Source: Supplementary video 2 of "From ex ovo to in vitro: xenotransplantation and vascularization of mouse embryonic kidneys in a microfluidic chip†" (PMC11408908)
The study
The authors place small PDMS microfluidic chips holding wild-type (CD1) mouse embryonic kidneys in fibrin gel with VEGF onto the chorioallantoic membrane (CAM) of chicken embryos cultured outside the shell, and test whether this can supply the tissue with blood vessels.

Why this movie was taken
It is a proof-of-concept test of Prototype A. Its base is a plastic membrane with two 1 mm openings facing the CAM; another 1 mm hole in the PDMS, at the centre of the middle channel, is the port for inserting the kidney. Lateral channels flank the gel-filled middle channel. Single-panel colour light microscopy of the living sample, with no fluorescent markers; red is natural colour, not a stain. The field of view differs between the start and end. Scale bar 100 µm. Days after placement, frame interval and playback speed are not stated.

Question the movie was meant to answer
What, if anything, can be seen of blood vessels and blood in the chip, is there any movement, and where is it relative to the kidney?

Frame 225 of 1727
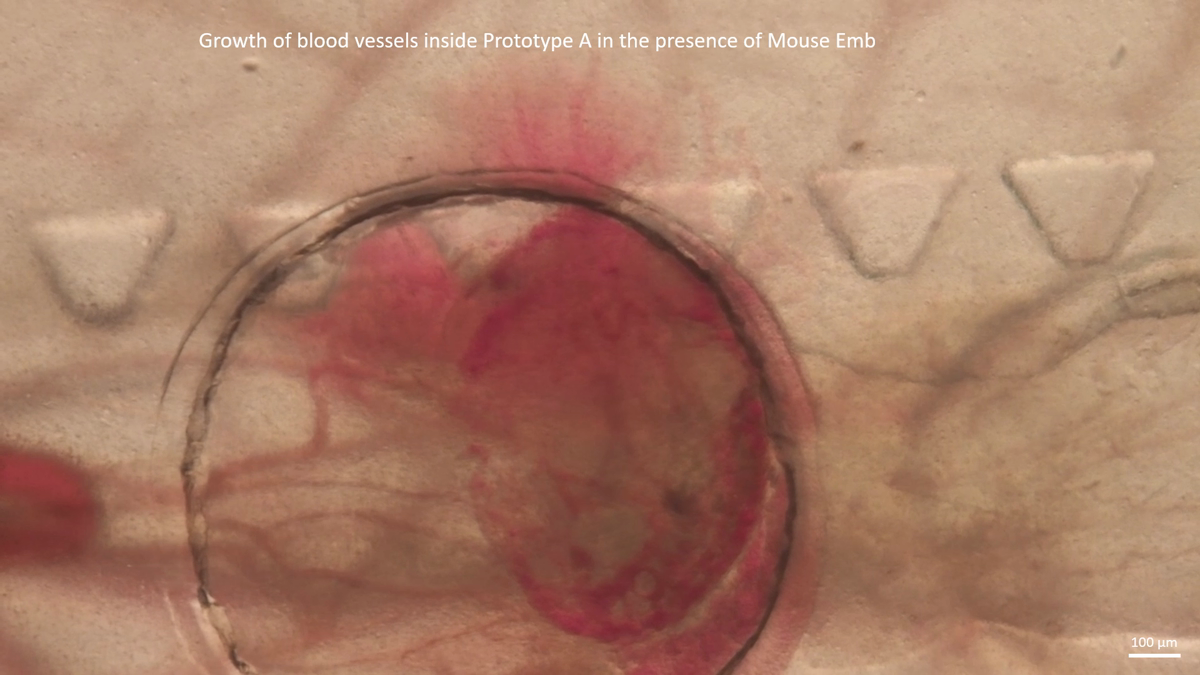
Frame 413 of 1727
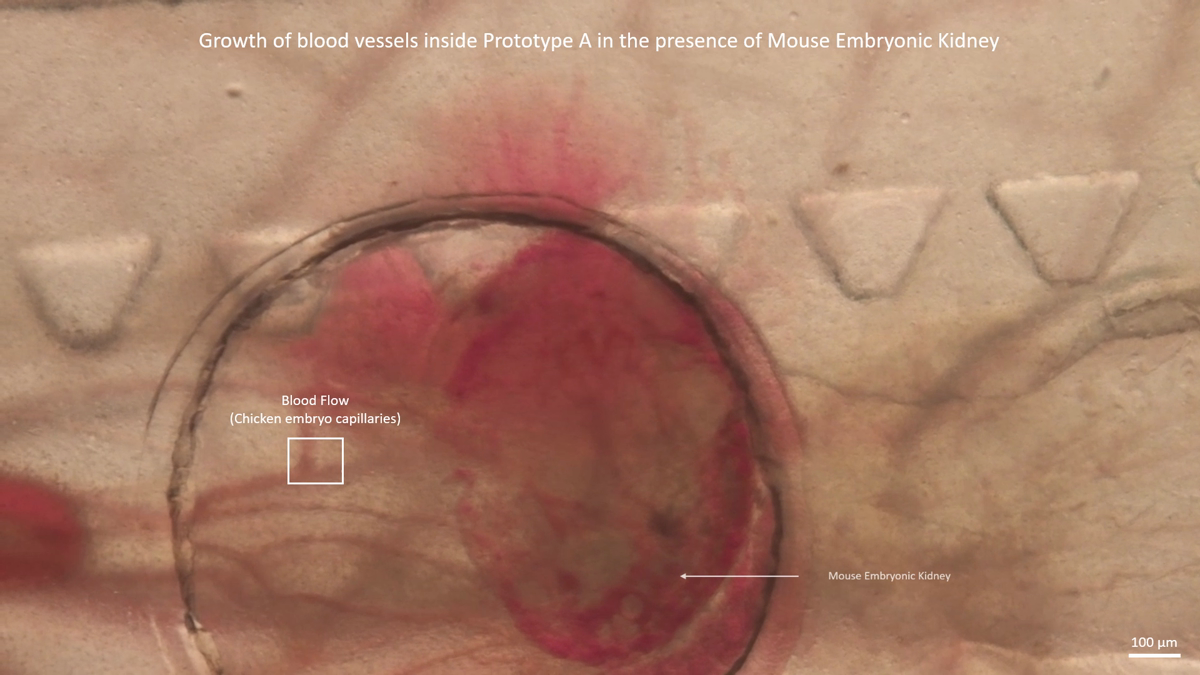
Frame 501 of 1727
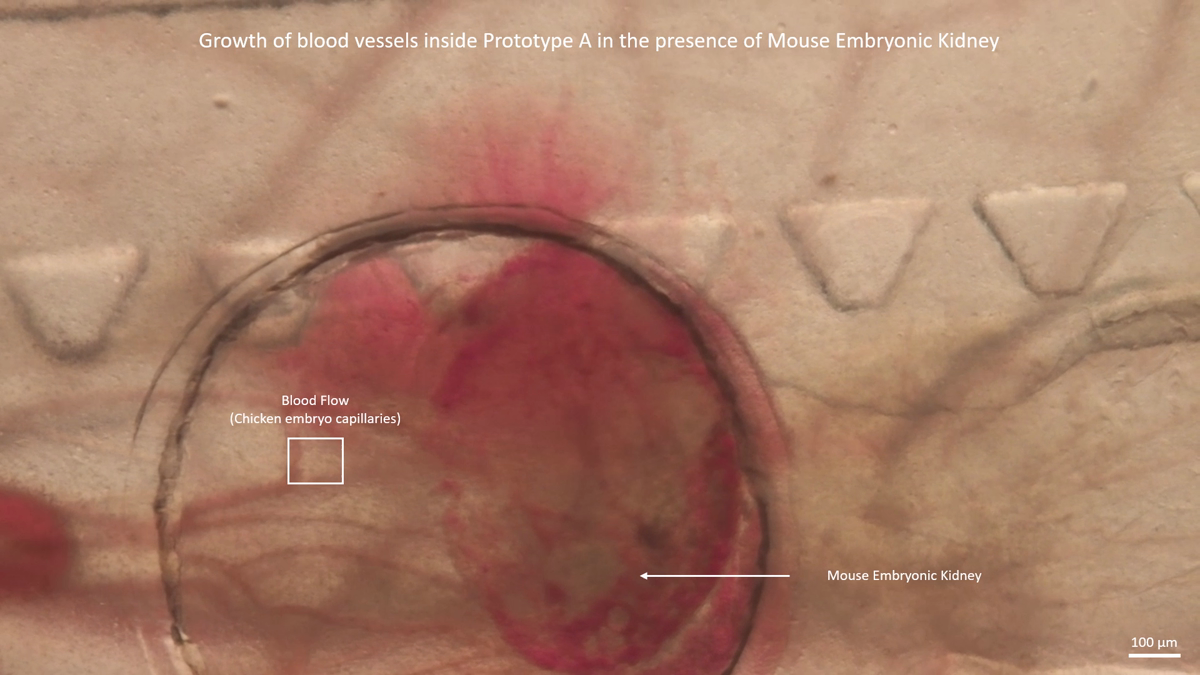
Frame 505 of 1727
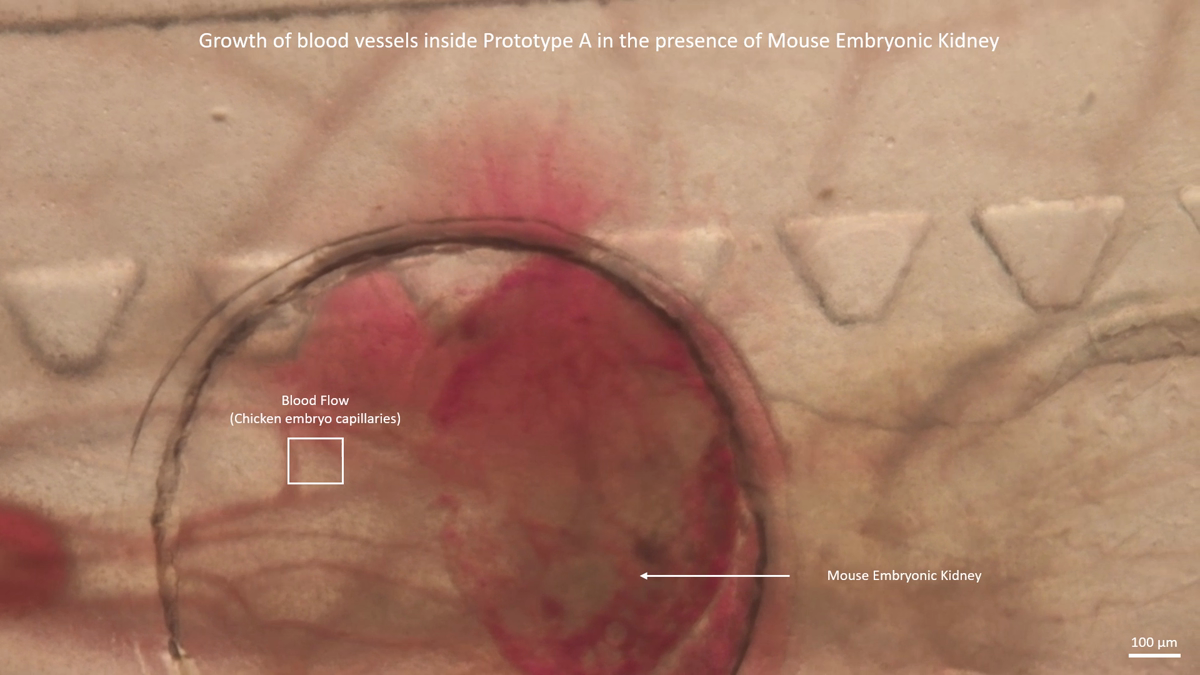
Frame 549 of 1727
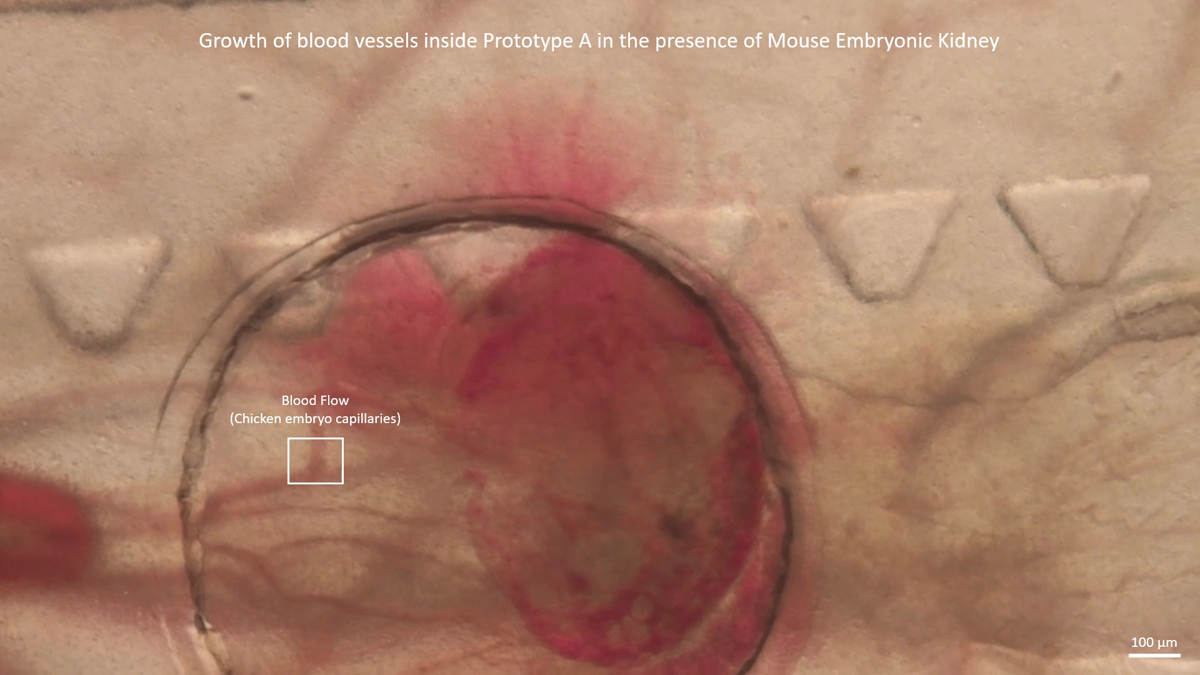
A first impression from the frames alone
One slowly perfused winding vessel lies in or on the kidney while most blood around it shows no flow. Seen in the notes' motion measurements: denser and paler stretches move along this line at about 3 µm per movie frame in several separate near-still stretches, while the dense marginal blood shows no clear flow. A path that repeats through changes of view is hard to explain as leaked blood. Inference: one vessel connected to the chick circulation may perfuse the kidney or its surface, and its neighbours may be blind, unconnected or clotted. The authors' on-screen flow label marks a capillary beside the kidney, so this line is the stronger candidate for perfusion of the organ itself. Its depth is unknown, and a chick vessel crossing the surface would look the same.

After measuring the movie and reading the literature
Blood flows in several vessels of grafted kidney
In one mouse embryonic kidney grafted onto a chick embryo, blood moves steadily through a winding vessel and several nearby branches, but this movie cannot show whether the dense blood around the kidney's edge is truly still.

One test came out against part of the finding. The claim that most blood around the kidney does not flow needs proof that dense flowing blood would be detected. I looked at the thick chick vessel in the same movie, which should be carrying blood, and its dense core gave no directional signal either. It is out of focus and may be too fast for every-third-frame sampling, but silence in dense blood is therefore weak evidence of stillness.

The movement itself is real. In five stretches registered to the kidney, the brightness pattern along an M-shaped red vessel travelled in one direction, above a shuffled null in 5 of 5. Speed was 2.95 ± 0.59 µm per movie frame, the first reader's value. Three rim lines exceeded their null in 0 of 15 line-stretches; an upper-left dense line did so marginally in 2 of 5, with opposite signs. Copies of the path placed elsewhere showed no travelling pattern when pooled.

The 'single vessel' is wrong. Blood climbs a right-hand feeder, rounds a loop, comes down to a junction and divides into an upward left arm and a downward trunk, 5 of 5 for each piece, although the lower trunk is inconsistent. A side branch, a second V-shaped vessel and a segment near the dark spot also flow in 5 of 5.

Adding the M's own signal to the margin showed that half its size would be found and a quarter marginal. That holds only if dense blood has similar texture.

Depth is suggestive. Most flowing vessels blurred with the kidney's rim when focus changed, while upper-left outside vessels stayed sharp; but the trunk blurred less, and some outside vessels blurred nearly as much. A chick vessel on the surface is not excluded. Chick supply, vessel-wall species and the cause of any stillness are untested and cannot be tested here.

In the Prototype B movie, fine kidney vessels fluctuate beside labelled clots, but relative variance does not separate them. The no-kidney movie cannot test the claim.

The source's supplementary caption already reports chick blood flow inside and outside this kidney. Supplementary Fig. 3 shows leaked blood beside and around a kidney, a ready source for marginal red. Explant perfusion on chick membrane was also shown before (PMC9277080). What remains new is a route, direction and per-frame speed in one sample, so I score it low.

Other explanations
1. Stage drift or pulsation: registered data; shifted copies and 0 of 15 rim line-stretches show travel; about 0.02.
2. Compression or noise: would not follow one anatomical path with one sign in 5 of 5 stretches; about 0.01.
3. Chick vessel crossing the kidney surface: not excluded; about 0.25.
4. Chick vessel in a clearly different plane: disfavoured by focus response, not ruled out; about 0.15.
5. Dense margin flows but is too uniform, out of focus or too fast to show it: a dense chick vessel in the same movie also gives no signal, so this stays fully open; about 0.45.
6. Only one vessel perfused: contradicted by flow in other segments in 5 of 5 stretches.

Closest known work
PMC11408908 (source, opened): states flow inside this same kidney; gives no route, direction or speed, and labels clots only in the Prototype B movie.
PMC9277080 (opened, selected passages): mouse kidney explants on chick CAM become perfused, shown with injected label; vessels lack arterial smooth muscle. Same kind of graft perfusion; differs in no chip and no red-cell tracking.
PMC9391397 (search opening only): human kidney organoids in chick coelom form perfused chimeric capillaries.
PMC11066115 (search opening only): ultrasound of chick blood supply to human cystic kidney tissue on CAM.
Left as new: only the traced route, its direction and its speed per frame in one sample.

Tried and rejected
Whole-frame phase correlation locked onto captions in frames 325-547 and was replaced by kidney template tracking. Tracking failed at about 410-515 (arrow overlay) and after about 1320 (kidney leaving view); excluded. Relative SD in s007 went against a still-clot reading but is noise- and label-limited. Vectors left of the kidney mostly point away from it, but fast inflow would be missed or aliased at 3-frame sampling, so no drainage claim is made. Lower trunk direction was inconsistent. My earlier claim that the margin's silence was adequately tested was withdrawn after the thick chick vessel also gave no signal.

